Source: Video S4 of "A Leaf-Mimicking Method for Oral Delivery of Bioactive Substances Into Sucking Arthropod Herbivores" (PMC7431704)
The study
The authors describe a feeding device for small sucking arthropods. A nylon mesh sheet on a flat plastic surface holds a thin layer of test liquid and is covered with stretched Parafilm, which the animals must pierce to reach the liquid. They test it with dye, pesticides, double-stranded RNA and fluorescent particles, mainly in spider mites.

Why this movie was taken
It is part of testing whether the device also suits an insect. It shows nymphs of the cotton aphid, Aphis gossypii, on the device. The liquid is 2.5% (w/v) Brilliant Blue FCF, a blue food dye used to trace liquid in the mesh and in the digestive tract. For aphids the mesh opening was 500 µm and the Parafilm was stretched less (thicker) than for mites. Single colour view, no fluorescent marker. The caption gives 16 min of recording, shown at 32× speed; no clock or scale bar is visible in the first and last frames. Time on the device before filming is not stated.

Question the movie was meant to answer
How do aphid nymphs behave on the device, and do they take up the liquid beneath the film?

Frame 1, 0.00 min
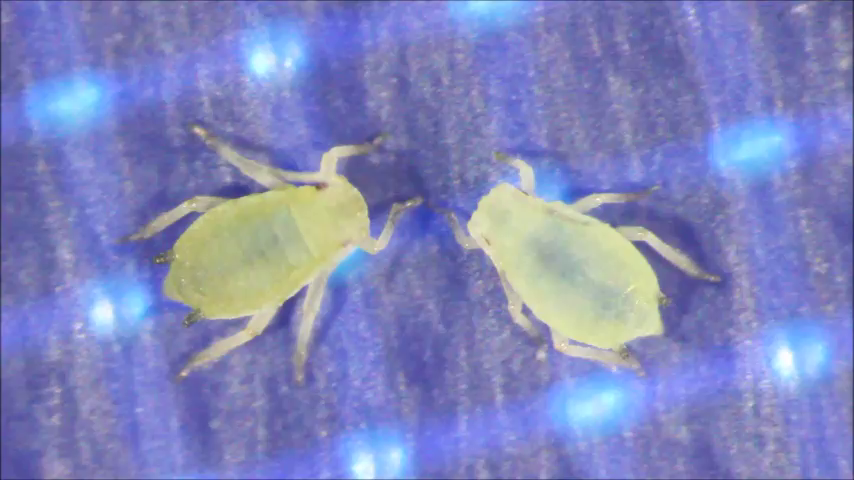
Two cotton aphid nymphs stand on stretched Parafilm, which takes the place of a leaf's surface over dyed liquid held in the mesh. An aphid feeds through a bundle of hair-thin stylets threaded from the labium, its beak. On plants, the stylets pass between cells to the phloem, where sap pressure helps drive ingestion, while saliva lubricates the stylets and gels into a sheath around them. Beneath Parafilm there is no comparable pressure, so a nymph must pierce the film and draw liquid up mainly with the muscular cibarial pump in its head. Liquid then passes through the foregut to the midgut, and waste leaves the anus as honeydew. The movie tests whether nymphs settle, probe and swallow here, with the dye marking the route.

Both nymphs have their legs planted and heads low over the film, a posture compatible with probing, but their bodies hide the beak and stylets. Through the translucent cuticle, the middle of the abdomen shows a dye-like tint, stronger in the paler of the two nymphs. The thinner flanks stay clear, which argues against background showing through and suggests gut dye swallowed before filming. Natural gut contents or other internal organs could also darken this region, so one frame cannot establish uptake.

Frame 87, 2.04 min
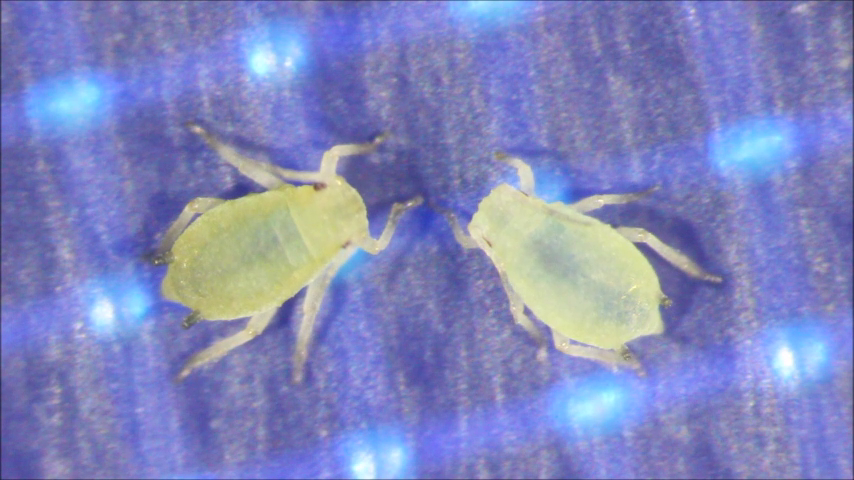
Both nymphs stay put for two minutes, as expected if their stylets are anchored through the film, because an aphid must withdraw the stylets before it can walk. The only clear movement is in one nymph, which draws in a hind leg in a single quick step between 0.33 and 0.38 min, brings the foot close to its siphunculus (one of the paired abdominal tubes), and keeps it there. Its head and other five feet hold their places, so this is a change of stance around a fixed head, probably a postural adjustment rather than the start of walking. Resting without probing could look the same, since the beak remains hidden.

The mid-abdominal tint persists in both nymphs, stronger in the one that kept all its legs still, with no steady deepening, so these two minutes add no evidence of fresh swallowing. Slow intake into an already tinted gut could go unnoticed.

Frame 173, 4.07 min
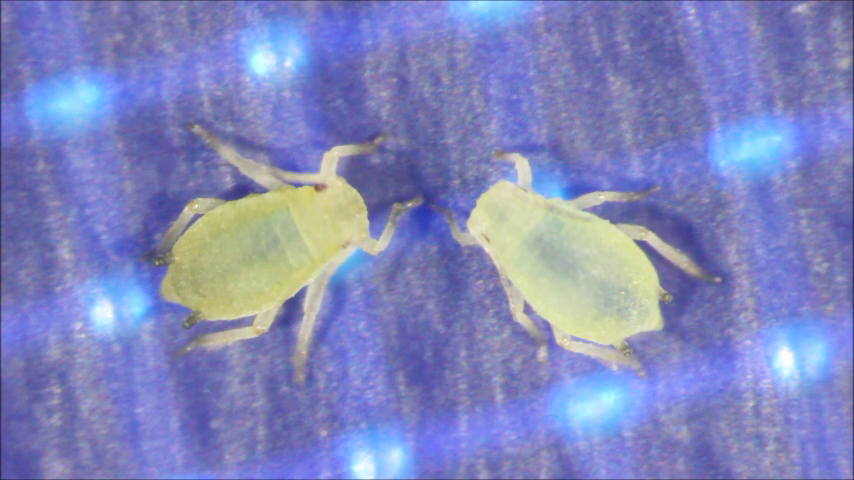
The nymph that drew in a hind leg earlier now does the same with the opposite one. Between 3.60 and 3.64 min that foot moves from well out behind the body to nearer the abdomen, then stays there, while the head and the other feet keep their places. Both hind legs are now tucked closer, so this nymph is still changing its stance without leaving its spot. That fits stylets left in place through the film, though a resting aphid could shift its legs in the same way.

Its neighbour takes no step, but between about 3.2 and 3.5 min its abdomen and then its head shift sideways by about 2% of its body length over planted feet, another small change of stance. Its dye-like tint forms a darker patch in the front half of the abdomen, with a fainter area toward the siphunculi, probably different stretches of gut. The patch varies slightly in outline but neither advances nor steadily darkens. Gut contractions could shift its contents this way, but so could the altered body position, and fresh uptake remains undemonstrated.

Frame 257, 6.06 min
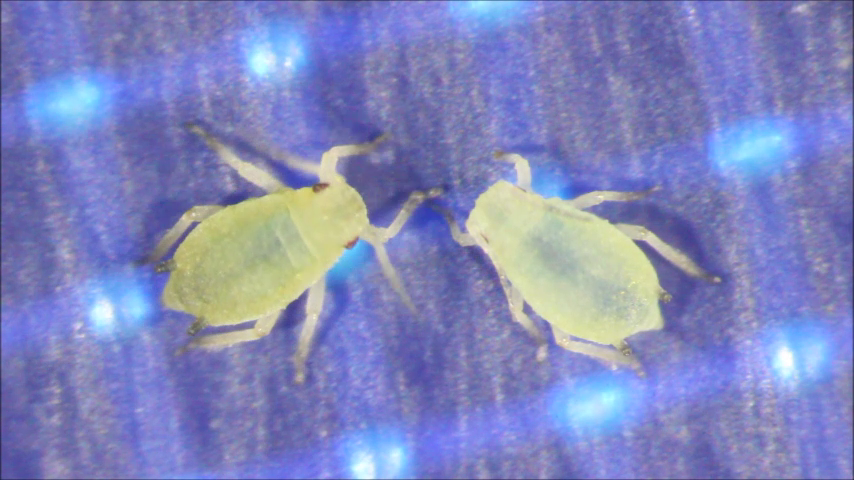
One nymph now breaks its long-held posture. Its antennae have lain folded back along its sides, apart from brief twitches of one antenna near 4.97 and 5.63 min, when it parted slightly from the middle leg and returned. They are still folded at 6.01 min, yet by 6.06 min both have swung away from the body, one now angled out ahead of the legs, and the front leg nearest its neighbour reaches further forward. Both dark red eyes have come into clear view and the abdomen has shifted slightly, so the head has probably lifted or tilted. The other five feet stay planted, so it has not begun to walk.

In other work, aphids typically hold their antennae back and still while probing or feeding, and move them again as they withdraw the stylets. This change could therefore mark the end of a probe, but the earlier twitches led to nothing, a response to its neighbour is also possible, and the beak remains hidden.

The neighbour keeps its stance. The abdominal tint persists in both nymphs without clear deepening, so fresh uptake is still unshown.

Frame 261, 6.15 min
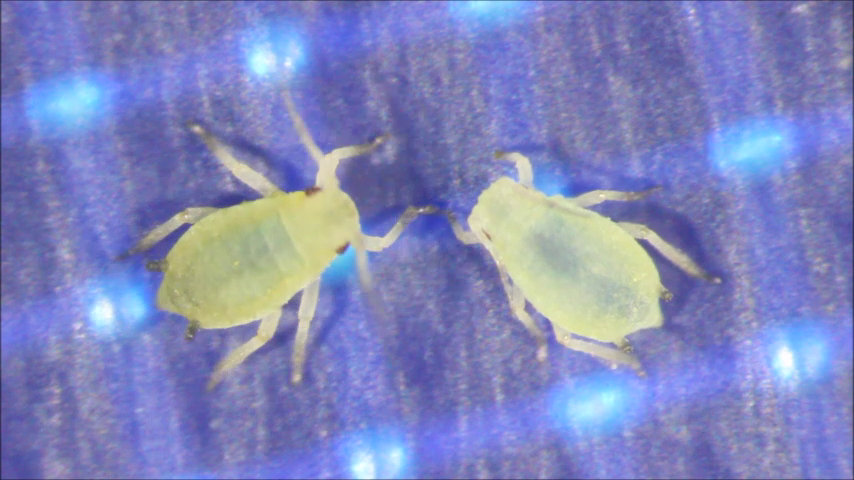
Within about five seconds, the active nymph goes from lifting its antennae to a brief whole-body movement. By 6.11 min its abdomen has stretched and swung, exposing folds between the segments at the tip, while one antenna sweeps forward. By 6.15 min the abdomen has shortened again, the antenna has swung back to the side, and the head sits slightly behind its starting position. Both hind feet have moved outward, reversing the earlier tucking, while the middle feet hold their places.

A backward pull against braced legs would suit stylet withdrawal and strengthens the idea that a probe is ending, though the hidden beak leaves this a guess. Aphids in other work also raise the abdomen and kick when disturbed or when shedding honeydew. No droplet is visible here, but its front foot lies almost against its neighbour's, so touch could be the trigger.

The neighbour raises no antenna and moves no foot, but its body shifts by about 2% of its length at 6.11 min and has begun to return by 6.15 min. It may flinch slightly or be jolted through the film or the nearby foot. Neither abdomen gains tint, so uptake remains unshown.

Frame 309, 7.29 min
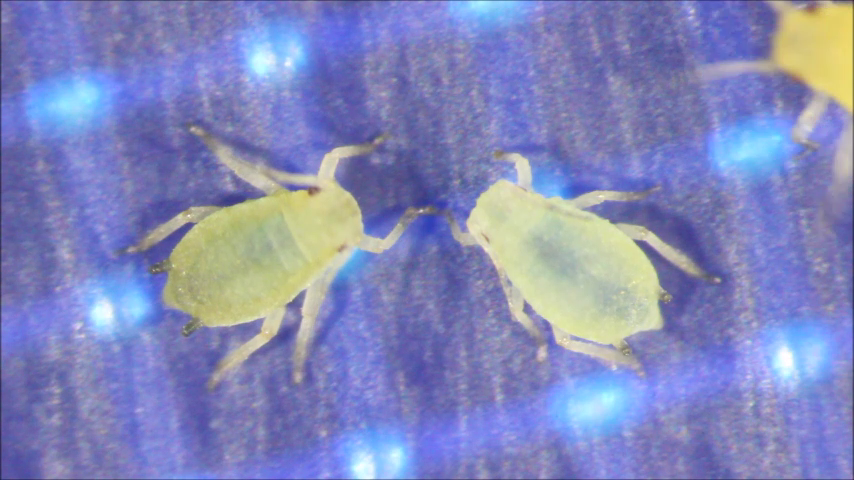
The active nymph quickly settles again. By 6.34 min both antennae are folded back along its sides, and its body has eased slightly forward over planted feet, partly undoing the earlier backward shift. It then holds still for almost a minute. This weakens my suggestion that it was ending a probe and leaving: it may have withdrawn its stylets and re-probed at the same spot, or never withdrawn them. A quick response to touch followed by rest would look the same.

Between 7.24 and 7.29 min a third aphid, more deeply pigmented, enters to the side of the neighbour, within about a body length of its hind leg, with its antennae held out ahead. Arriving in under three seconds, it is almost certainly walking, so its stylets must be out of the film; the extended antennae suit searching by touch and smell. Only its front end is visible, so its gut cannot be judged.

Neither settled nymph has yet responded to the newcomer. Their abdominal tint is unchanged, so fresh uptake remains unshown.

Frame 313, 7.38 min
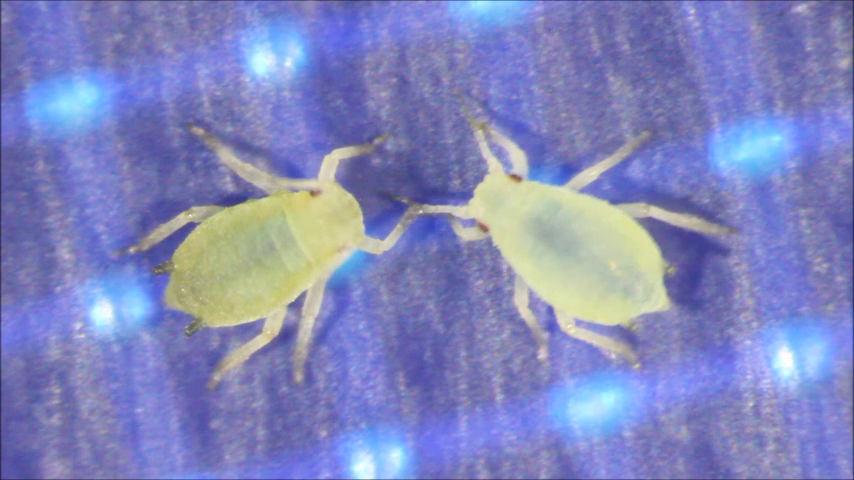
Both settled nymphs now react to the passing aphid. By 7.34 min the larger newcomer has walked around to the neighbour's head, and one of its legs lies against or just above the neighbour's raised antenna. Aphid antennae carry touch and odour sensors, so either contact or scent could have prompted the response. The neighbour swings both antennae forward, its red eyes come into view as its head probably lifts, and one hind leg kicks backward. By 7.38 min the newcomer has gone and that leg is drawn in again, but the opposite middle and hind feet have been re-placed and the antennae stay out, one reaching over the first nymph's front foot.

The first nymph swings the antenna on the newcomer's side forward at 7.34 min, past its front leg, and has folded it back by 7.38 min with all its feet still planted. Its response is briefer and weaker, perhaps because the newcomer passed farther away.

The neighbour's head barely leaves its spot, so it may have interrupted a probe without fully withdrawing its stylets. The reaction resembles the first nymph's earlier one, so another aphid's movement could have set that off too. Neither abdomen gains tint, so fresh uptake remains unshown.

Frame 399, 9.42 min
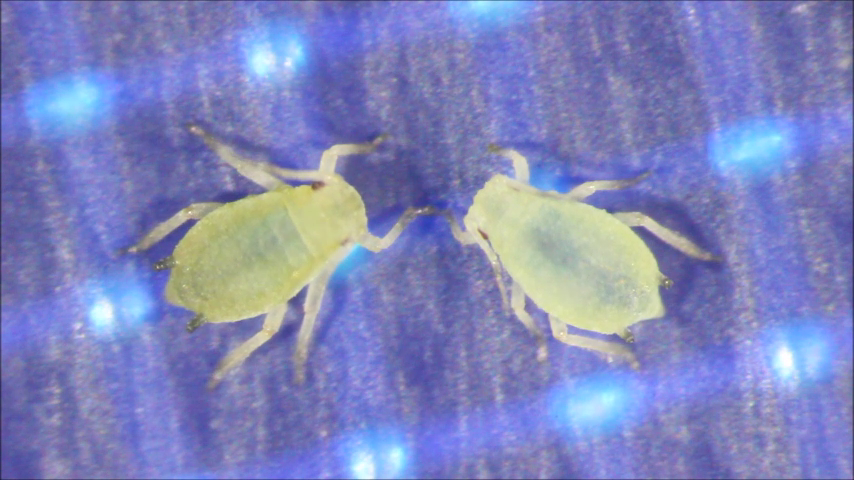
The disturbed neighbour returns to a probing-like posture within about 25 seconds of the newcomer's departure. Its antennae have already left their forward pose by 7.43 min, but its head stays raised until the feet are reset: at 7.67 min the hind foot on the side away from the folded-in leg is pulled closer, and at 7.76 min the middle foot on that side follows, the head drops and the antennae lie along the body. Settling so quickly with its head within about 1% of a body length of the old spot fits stylets that stayed in the film, or a fresh probe nearby; simple rest remains possible because the beak is hidden.

The dye-like patches in the front and rear abdomen look more distinct after it settles, but both were present earlier. They sharpen as the body changes tilt and then stay steady, so the changed view through the cuticle explains this better than fresh swallowing.

The first nymph keeps its feet planted but eases its body slightly at about 7.9 to 8.0 min and again near 8.9 min, when its neighbour also shifts a trace. Such small weight shifts leave the posture unchanged. Its tint shows no clear gain, leaving uptake during filming unproven.

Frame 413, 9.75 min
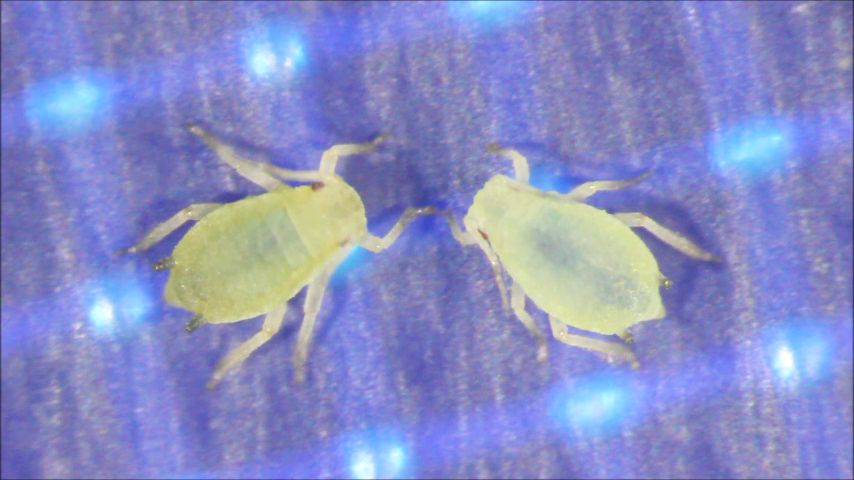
Both nymphs stay settled for these 20 seconds, with every foot in place, heads low and antennae folded back. This extends the quiet spell that began after the newcomer left, and it still fits either stylets held through the film or plain rest.

Their front feet remain almost touching, yet neither reacts. If touch set off the earlier startles, a moving or sudden contact was probably needed; steady closeness to a neighbour is tolerated, as in the dense colonies this species forms on plants.

In the neighbour, the dye-like patch in the front abdomen looks more compact at one moment and more drawn out at another, without advancing toward the rear patch. The first nymph's fainter tint also varies in distinctness. Gut muscle contractions could reshape the contents this way, but the differences are close to frame-to-frame variation. Neither gut shows a sustained gain, so fresh uptake remains unshown.

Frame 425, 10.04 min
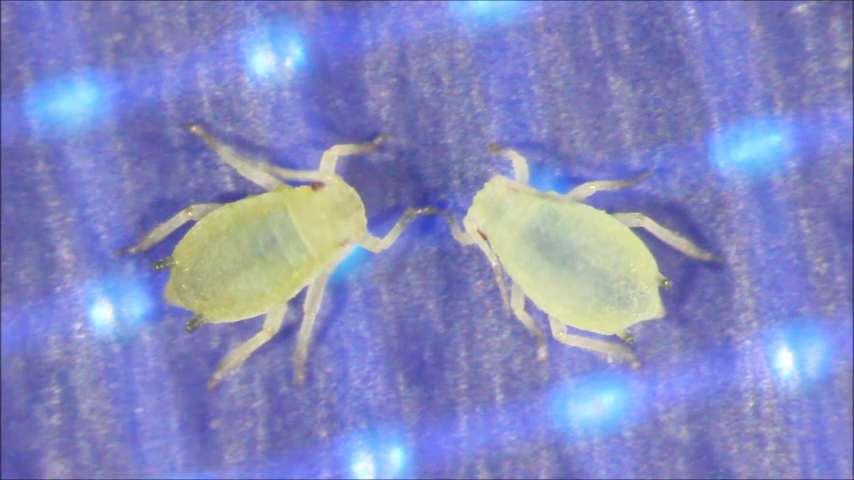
Neither nymph visibly changes its behaviour over these 17 seconds: every foot stays planted, with heads low and antennae folded back. The first nymph has kept its antennae folded for more than two and a half minutes, since it raised one to the passing aphid, and its neighbour has kept its feet in place for more than two since re-placing the last one. Such stillness would suit sustained probing, because drawing liquid through the stylets needs no outward body movement, but a resting aphid would look the same.

The neighbour's front abdominal patch still varies slightly in shape and contrast, and the first nymph's tint remains faint. Neither patch moves steadily along the abdomen or darkens, so gut contractions are possible but no net transport or fresh uptake can be shown. No honeydew droplet appears at either hind end; since aphids release honeydew only intermittently, its absence over so short a time says little about whether they are feeding.

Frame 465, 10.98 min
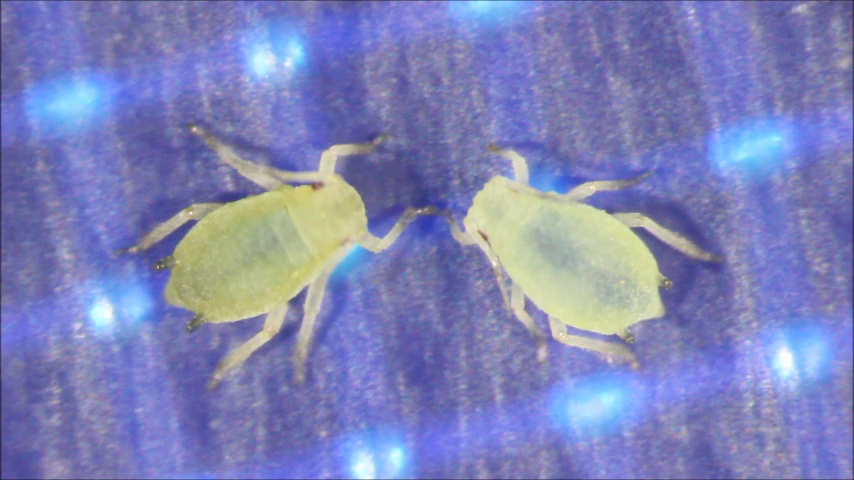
Both nymphs remain settled for nearly another minute, with feet planted, heads low and antennae folded back. The first has now kept its feet in place for more than four and a half minutes and its neighbour for more than three, so neither resumes searching after its disturbance. Such lasting settlement suits stylets held through the film somewhat better than a brief pause between probes, but prolonged rest is not excluded.

The neighbour's front abdominal patch alternates between compact and more drawn-out forms, and the first nymph's tint looks a little clearer at the end. Neither change builds steadily, and neither patch moves toward the hind end. Gut contractions may be mixing the contents in place, though part of the variation may be image flicker. A steady tint does not rule out swallowing, because small sips would add little to an already dyed gut; fresh uptake simply remains unshown.

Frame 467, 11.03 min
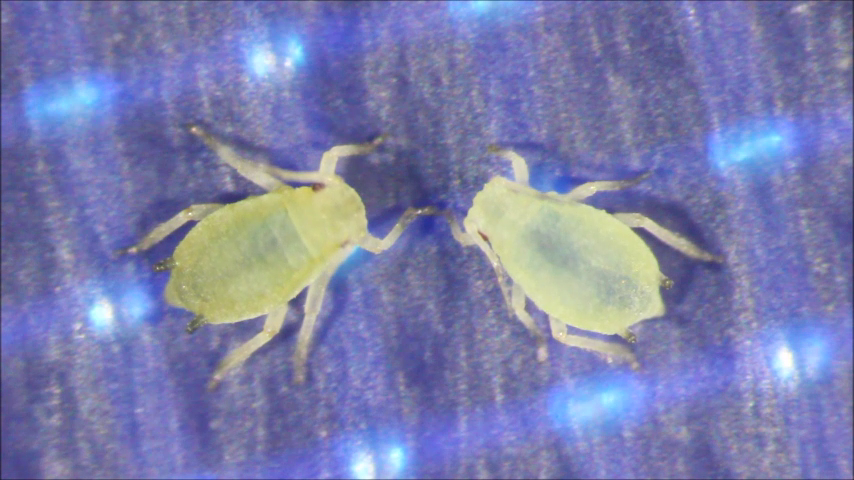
Neither nymph visibly changes its behaviour in these three seconds: feet, heads and folded antennae all hold their places, so the long settled spell simply continues, through either sustained probing or rest.

The abdominal tint looks slightly crisper in both nymphs at once, most clearly in the first. Two separate guts are unlikely to fill in step within seconds, and the surrounding film and mesh change in contrast at the same moment, so a shift in the image explains this better than swallowing. That also weakens my earlier suggestion that small variations in the patches reflect gut contractions mixing the contents. The neighbour's front and rear patches keep their positions, so there is still no evidence of dye moving along the gut or of fresh uptake.

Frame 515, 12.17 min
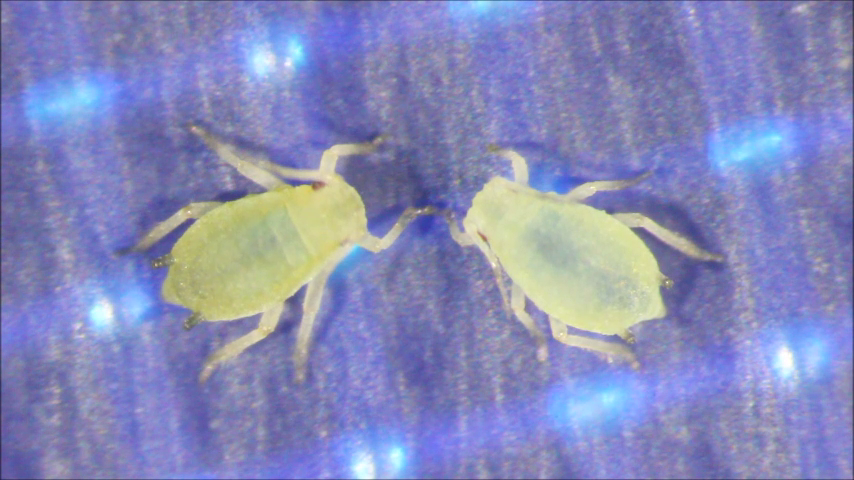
The first nymph, whose feet have stayed in place for more than five and a half minutes, now makes a small adjustment of its hind body. Between 12.02 and 12.07 min one hind foot steps back and slightly inward by about 5% of body length, and the abdomen swings a little away from it. The head shifts by a trace and largely returns, while the other feet keep their places. A pivot around a nearly fixed head fits stylets still held through the film, like this nymph's earlier hind-leg adjustments, though a resting aphid could shift its weight the same way. Its antennae stay folded back and its neighbour does not move beforehand, so this does not look like another startle.

The neighbour stays settled, with its feet unmoved for more than four minutes. Its front and rear abdominal patches keep their positions, and neither nymph's tint deepens beyond flicker. No honeydew droplet appears as the first nymph moves its abdomen, so neither fresh uptake nor excretion is shown.

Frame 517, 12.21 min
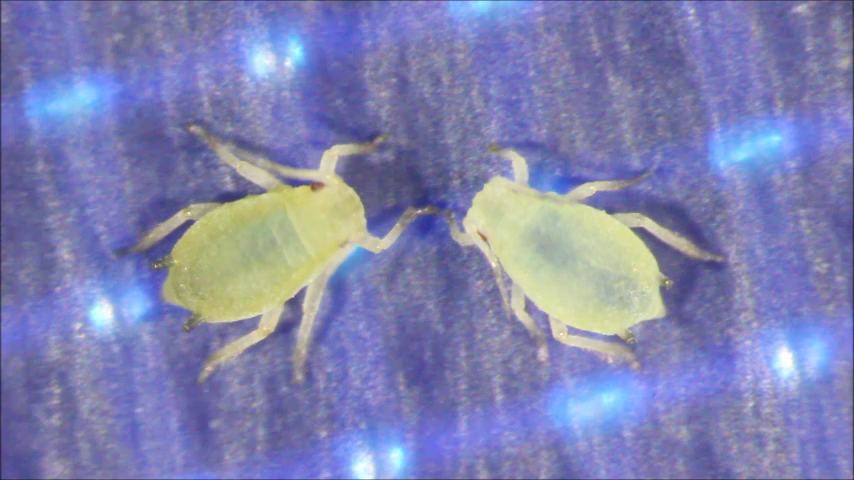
Neither nymph visibly changes its behaviour over these two to three seconds. The first nymph's small hind-body adjustment has paused: its abdomen and hind feet keep the position they had just reached, and its antennae stay folded back. Stopping at once without lifting the head suits a brief shift of stance better than the start of stylet withdrawal, though a resting aphid could also shift and stop. The neighbour stays settled, with their front feet still almost touching.

The dye-like tint looks a little crisper in both abdomens at once, as it did near 11.03 min, and the film's texture sharpens with it, so the image has probably changed rather than the guts. The neighbour's front and rear patches keep their places, leaving fresh uptake unshown.

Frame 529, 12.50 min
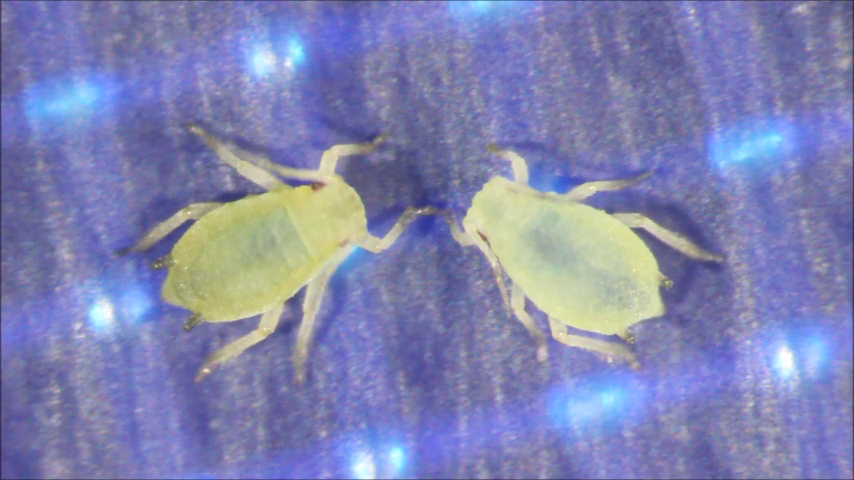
Both nymphs stay settled for these 17 seconds, with heads low, antennae folded back and front feet still almost touching. The first nymph finishes its change of stance: the hind foot that stepped back near 12 min creeps a little further the same way, by about 2% of body length, until about 12.40 min and then stops, while its head and remaining feet hold their places. The adjustment therefore led to neither walking nor searching, which supports a change of stance during a continuing stay, through either probing or rest.

The dye-like tint in the front abdomen looks slightly clearer in the first nymph, and the neighbour's front patch looks a little more elongated. These differences come and go at about the scale of earlier flicker, and neither nymph's tint advances toward the hind end. Brief gut contractions could contribute, but there is no sustained gain to show swallowing. No honeydew appears, so the movie still shows tolerance of the film better than it shows uptake through it.

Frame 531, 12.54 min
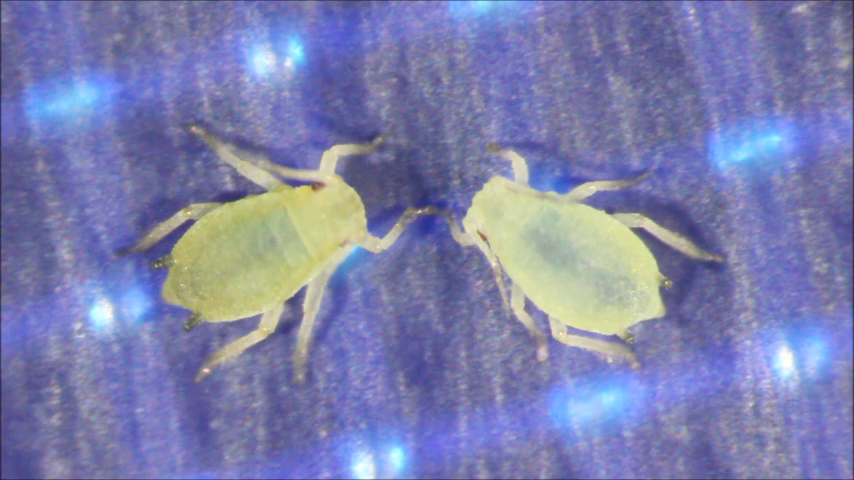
Neither nymph visibly changes its behaviour over these two to three seconds: heads stay low, antennae stay folded back and every foot holds its place, so the settled stay continues through either probing or rest. The first nymph's hind foot has stopped creeping backward, so its change of stance is complete.

The neighbour's front and rear dye-like patches keep their positions and extent. Their edges and the fine grain of the cuticle near the siphunculi look slightly crisper, but the film's texture sharpens too, as at 11.03 and 12.21 min, so the image has probably changed rather than the gut. Swallowing at the slow rate expected of a small nymph would add too little dye to see in a few seconds, so this interval neither supports nor weakens the case for uptake.

